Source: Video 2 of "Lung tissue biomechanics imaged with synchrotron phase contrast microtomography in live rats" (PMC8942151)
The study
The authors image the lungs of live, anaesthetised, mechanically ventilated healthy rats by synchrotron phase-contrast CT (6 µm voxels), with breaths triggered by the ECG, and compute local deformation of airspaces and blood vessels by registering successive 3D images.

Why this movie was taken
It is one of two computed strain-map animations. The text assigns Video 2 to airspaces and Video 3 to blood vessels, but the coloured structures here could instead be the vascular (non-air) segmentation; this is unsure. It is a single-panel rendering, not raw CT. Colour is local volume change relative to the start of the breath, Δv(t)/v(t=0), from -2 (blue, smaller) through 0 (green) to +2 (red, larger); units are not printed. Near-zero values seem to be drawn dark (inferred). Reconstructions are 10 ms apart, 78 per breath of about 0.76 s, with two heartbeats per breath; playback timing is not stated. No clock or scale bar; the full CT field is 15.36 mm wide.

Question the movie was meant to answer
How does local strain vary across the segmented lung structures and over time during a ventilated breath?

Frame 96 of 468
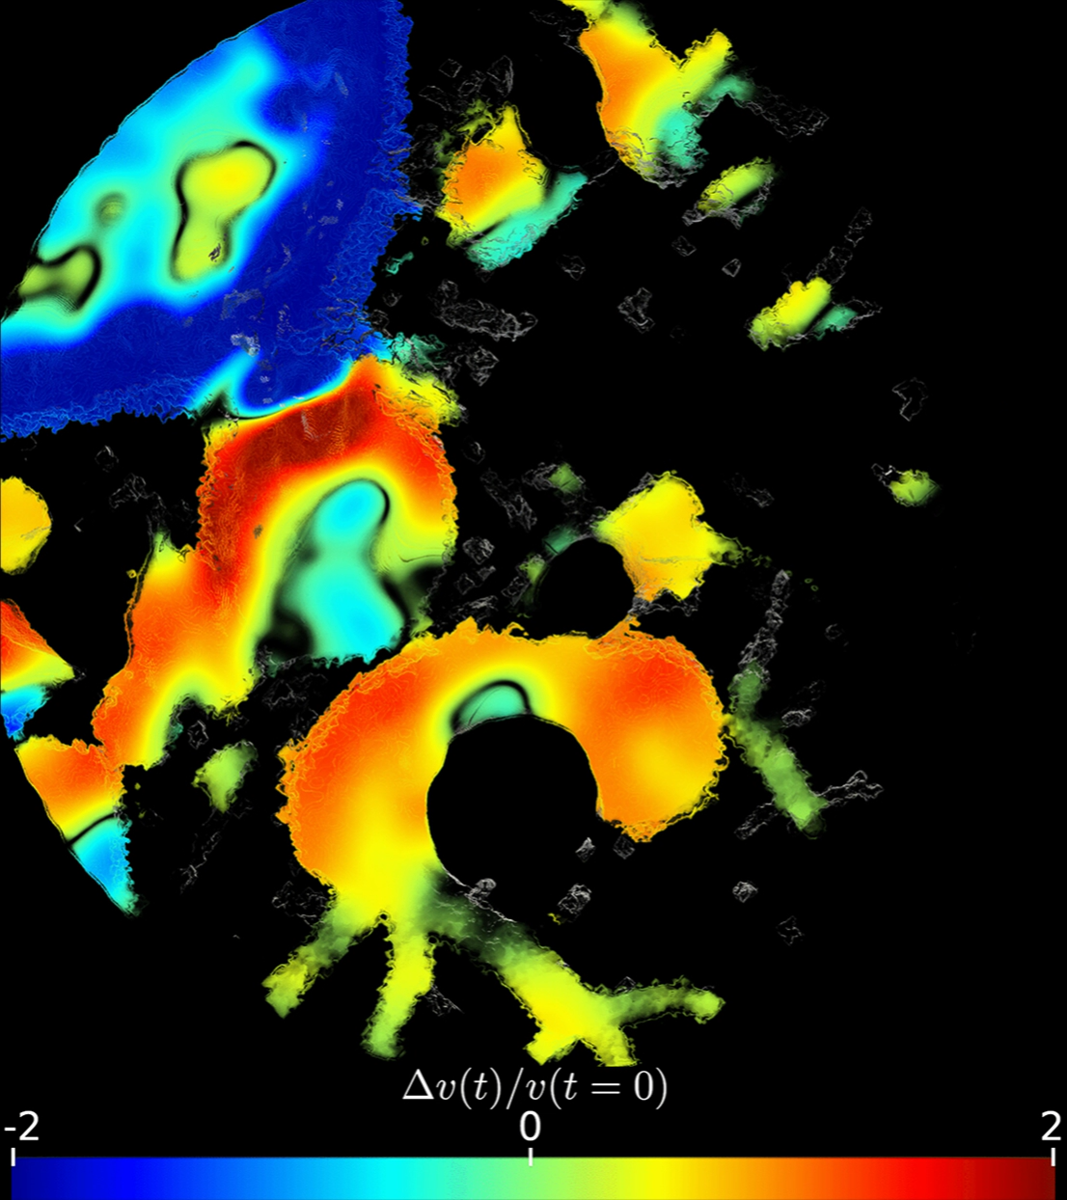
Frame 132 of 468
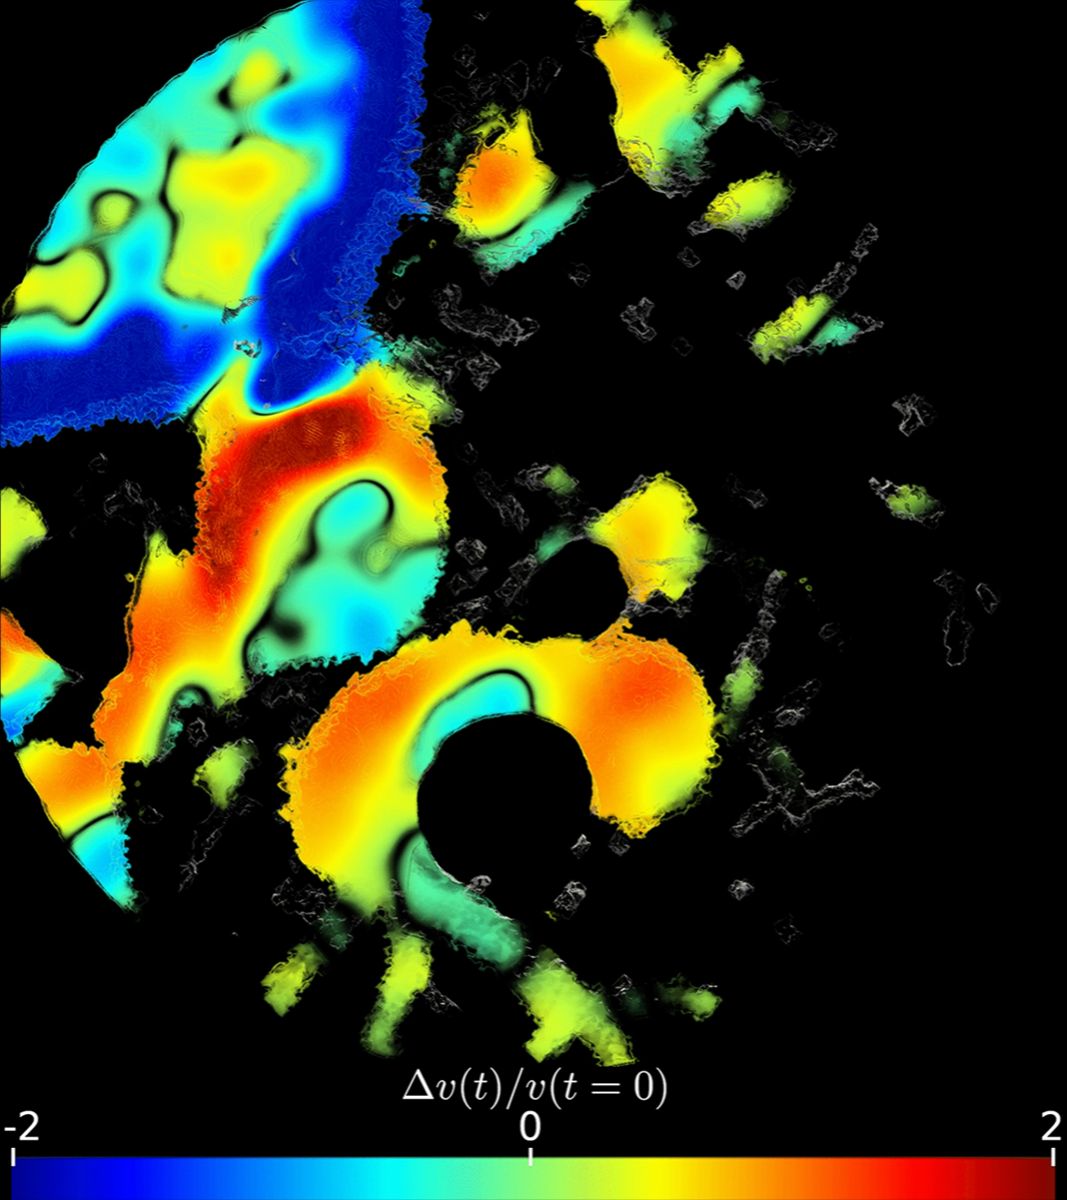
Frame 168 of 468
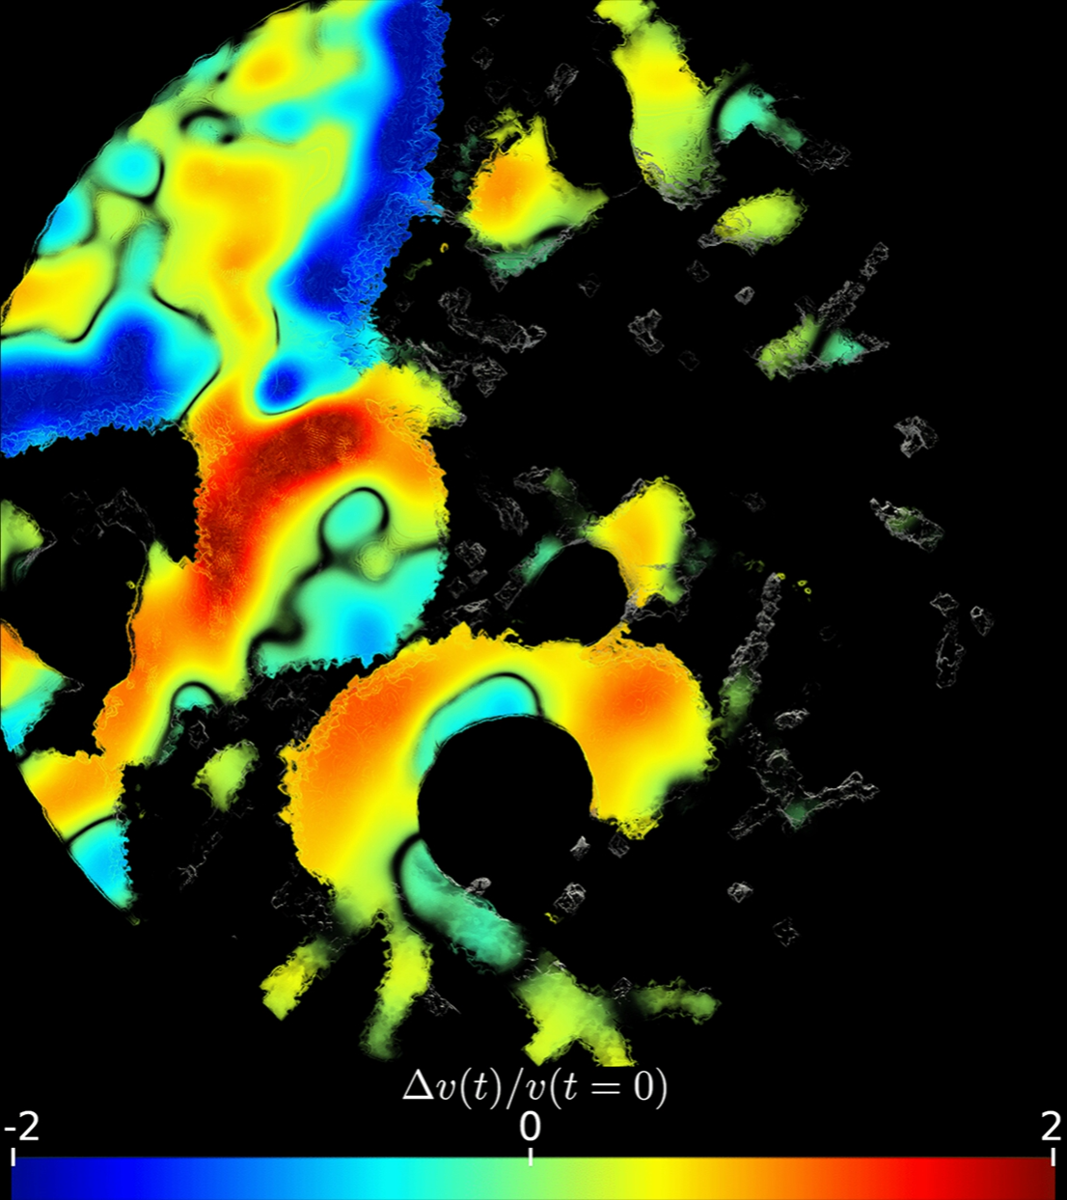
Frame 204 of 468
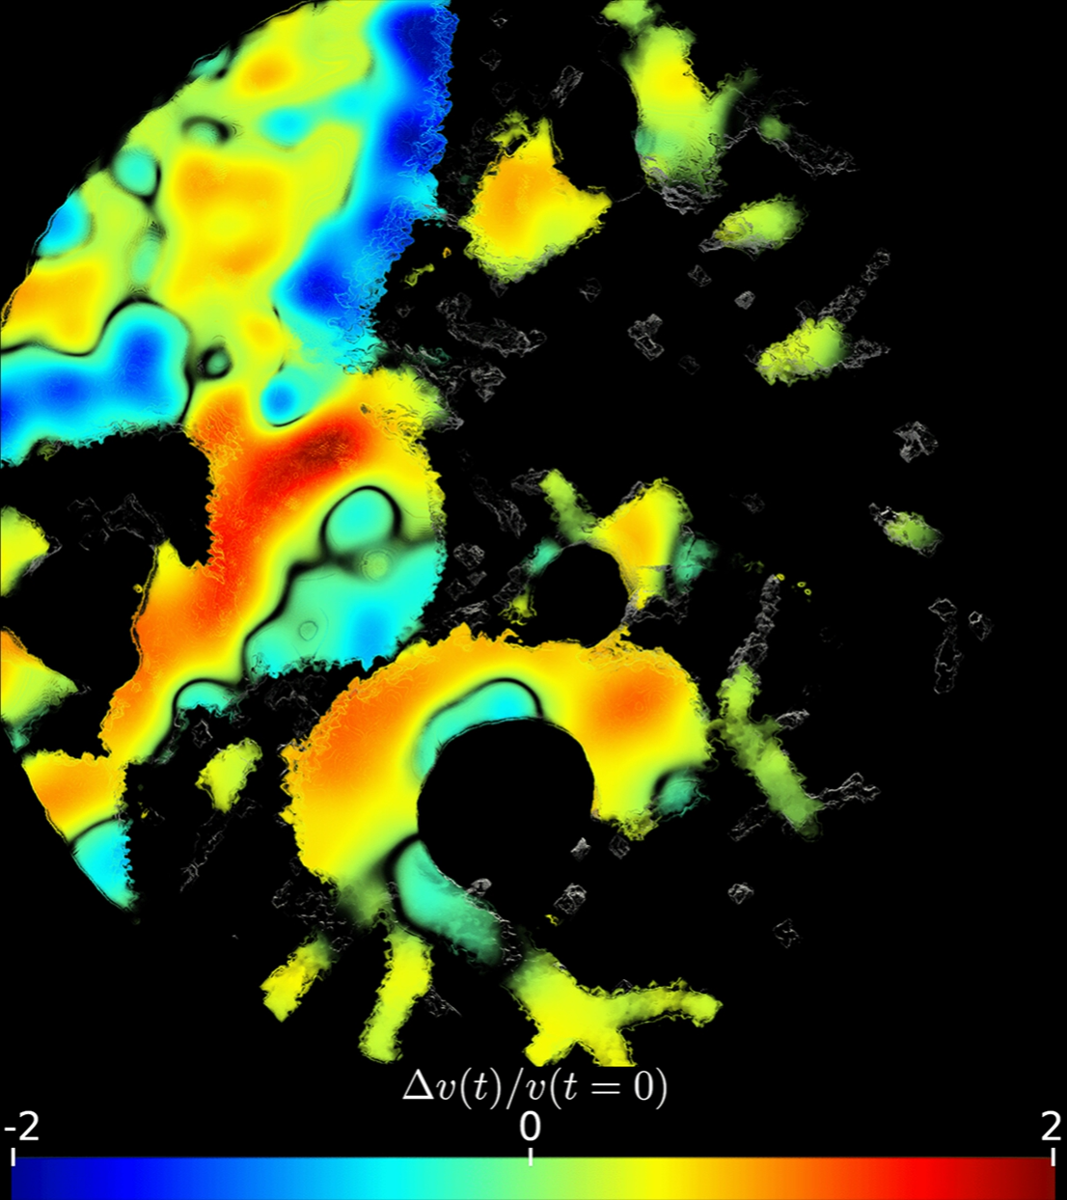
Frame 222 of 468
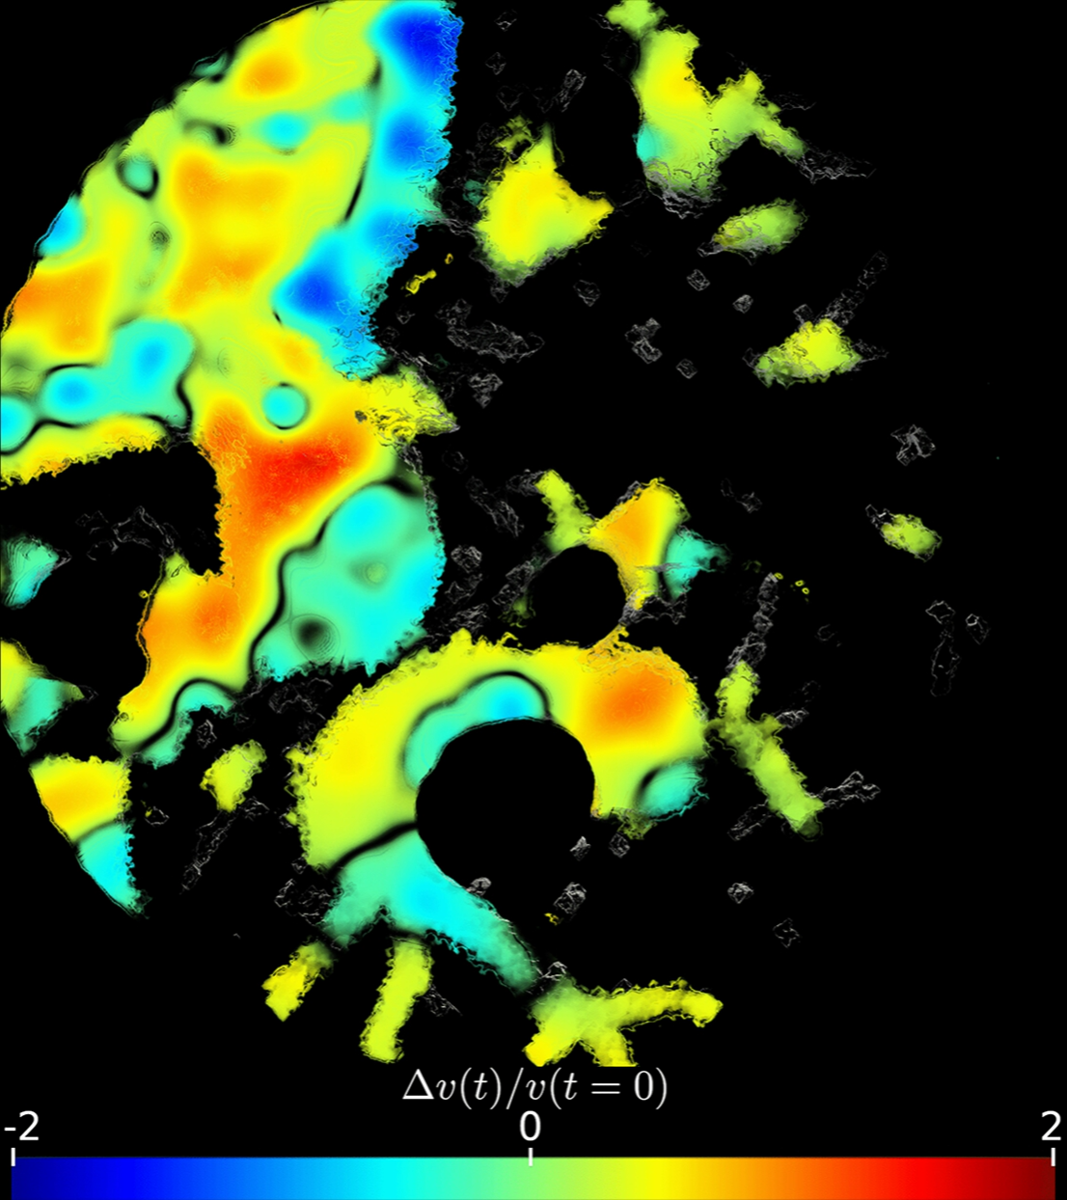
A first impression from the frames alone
Small vessels differ at matched heartbeat phase, exposing a breathing component that large vessels hide. Seen: one beat apart, the large arms repeat nearly the same pattern (168 and 402). The small lateral branch and peripheral profiles show gain at 96-119 and 204-252, but loss or baseline at 372-422. The lower tree is mainly in gain at 168-204 and mainly in loss at 372-382. The companion airspaces are fuller in the first interval. Known: lung inflation tends to pull open extra-alveolar vessels. Inference: subtracting phase-matched beats could separate the ventilator's load from the heart's in one breath, with the balance shifting toward breathing in smaller vessels. Accumulated drift and through-plane sliding are competing explanations.

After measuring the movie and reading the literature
Breathing shows in small lung vessels, probably tissue stretch
In one ventilated rat breath, the computed strain of several small lung vessels differs between two heartbeats in step with lung inflation, but this may be stretch or movement of the surrounding lung, and the claim that it matters more in smaller vessels is only tentative.

Not testable here: airway pressure held constant, a changed tidal volume, another animal, and lumen area in 3D. This is one breath with two heartbeats, in 11 regions drawn by hand. It can show an association in computed strain, not its cause.

During that breath, the same cardiac phase is seen once with the lung inflated and once while it empties. The first reader proposed that large arteries look alike on both beats while small vessels do not, exposing breathing.

The colour difference is there. The lateral branch is mostly gain at parts of the first beat and about 70% loss late in the second; the lower tree turns to mostly loss at frame 372 and is then mixed; one peripheral profile is weak. The large arms repeat in pattern but not exactly.

A link to lung volume is likely but not secure. Fitted volume slopes are positive in 11 of 11 regions, and volume beats linear drift in all 11 even without each beat's early steps. Yet only 5 of 11 regions, including lower tree and lateral branch, beat shifted volume curves; six do not. Without early steps, drift alone explains 62% and 76% of the residual in lower tree and lateral branch, and clearly helps the fit in five other regions.

The size claim is weaker. Breathing slope does not depend on calibre. The ratio of breathing to heartbeat falls with calibre using one volume curve, p about 0.02, but not the other, p about 0.06. Large vessels may hide breathing simply because their pulse is large.

Whether lumens open is untested. Strain is the divergence of a smoothed displacement field, and in the authors' plots small-vessel strain resembles airspace strain in size; shared stretch is my inference. Raw CT shows the lower tree leaving the plane during inflation and returning as colour turns to loss. A similarity proxy for that movement correlates 0.81 with volume there, so the two cannot be separated.

The source paper already plots the effect: in Figure 3D two small-vessel traces stay positive to about 0.75 of the breath, then fall to or below zero, while the artery makes two similar pulses. Its text mentions only damping and calibre. Separating breathing and heartbeat waves was done in a human main pulmonary artery (PMC10991550). What remains is a tentative phase-matched reading of published curves.

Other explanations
1. Genuine widening of extra-alveolar vessels (about 0.2). For: timing and direction agree. Against or missing: no lumen measured at gain frames, because the lower tree is out of plane at almost all of them. The visible part of the lateral branch measures 35-37 px at steps 4 and 60-74; the 51 px at steps 0, 2 and 76 includes merged structures. Inconclusive either way.
2. Through-plane sliding or registration error linked to lung position (about 0.2 as main cause). For: lower-tree CT similarity to t=0 falls from 0.97 to about 0.09 and is back to 0.48 at step 62, when colour turns to loss; a dissimilarity proxy explains 0.85 of lower-tree residual and correlates 0.81 with volume; in the right arm it beats volume, 0.63 to 0.60. Against: volume fits better in 10 of 11 regions, and in 5 of the 6 with a local proxy; in the lower tree the proxy adds nothing to volume. The proxy measures appearance, not depth, so this is not excluded.
3. Accumulated drift (about 0.1 as main cause; a contributor in about 5 of 11 regions). For: see late-step fits, a check. Against: lower-tree and lateral means end at -0.00, and drift fits poorly over the whole breath.
4. Arterial/venous differences or real beat-to-beat haemodynamics: not separable in one breath.

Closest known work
Nearest: PMC8942151 (source, opened). Same data; Fig 3D already plots the beat-to-beat difference. Left as new: only the phase-matched subtraction and its link to lung volume, tentative here.
PMC10991550 (opened at passages): separates respiratory and heartbeat waves in right main pulmonary artery area by Fourier analysis of dynamic CT. Same idea; human, one large vessel, direct area.
PMC13156363 (opened at passages): review restating the source; no vessel breathing component in those passages.
PMC13066536 (opened at passages): vessel-area pulsation in free-breathing lung MRI, with respiratory frequency filtered out.
PMC11618265 (search listing only, not opened): cyclical on-off microvascular flow with ventilation in rabbits; flow, not calibre.
Inflation pulling open extra-alveolar vessels is textbook knowledge; no open paper measuring it at this scale appeared in my searches.

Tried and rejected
Identical repetition in the large arms: rejected. Linear drift as sole cause in lower tree and lateral: unlikely, but less decisively than a whole-breath fit suggests. Size dependence: fails significance with the movie's airspace curve, so kept only as tentative. Direct CT lumen measurement: failed, branches leave the plane or merge. Through-plane proxy: run, does not separate position from volume in the lower tree. Other lags: 39 steps gives the smallest difference for both arms, lower tree, lateral, (820,345) and (910,520); 36 is smaller for upper A, upper B and mid, 42 or 45 for the two upper/mid branches. Heart control: interior R2 0.10-0.20, edge 0.60-0.68, so a good volume fit is not specific to vessels.

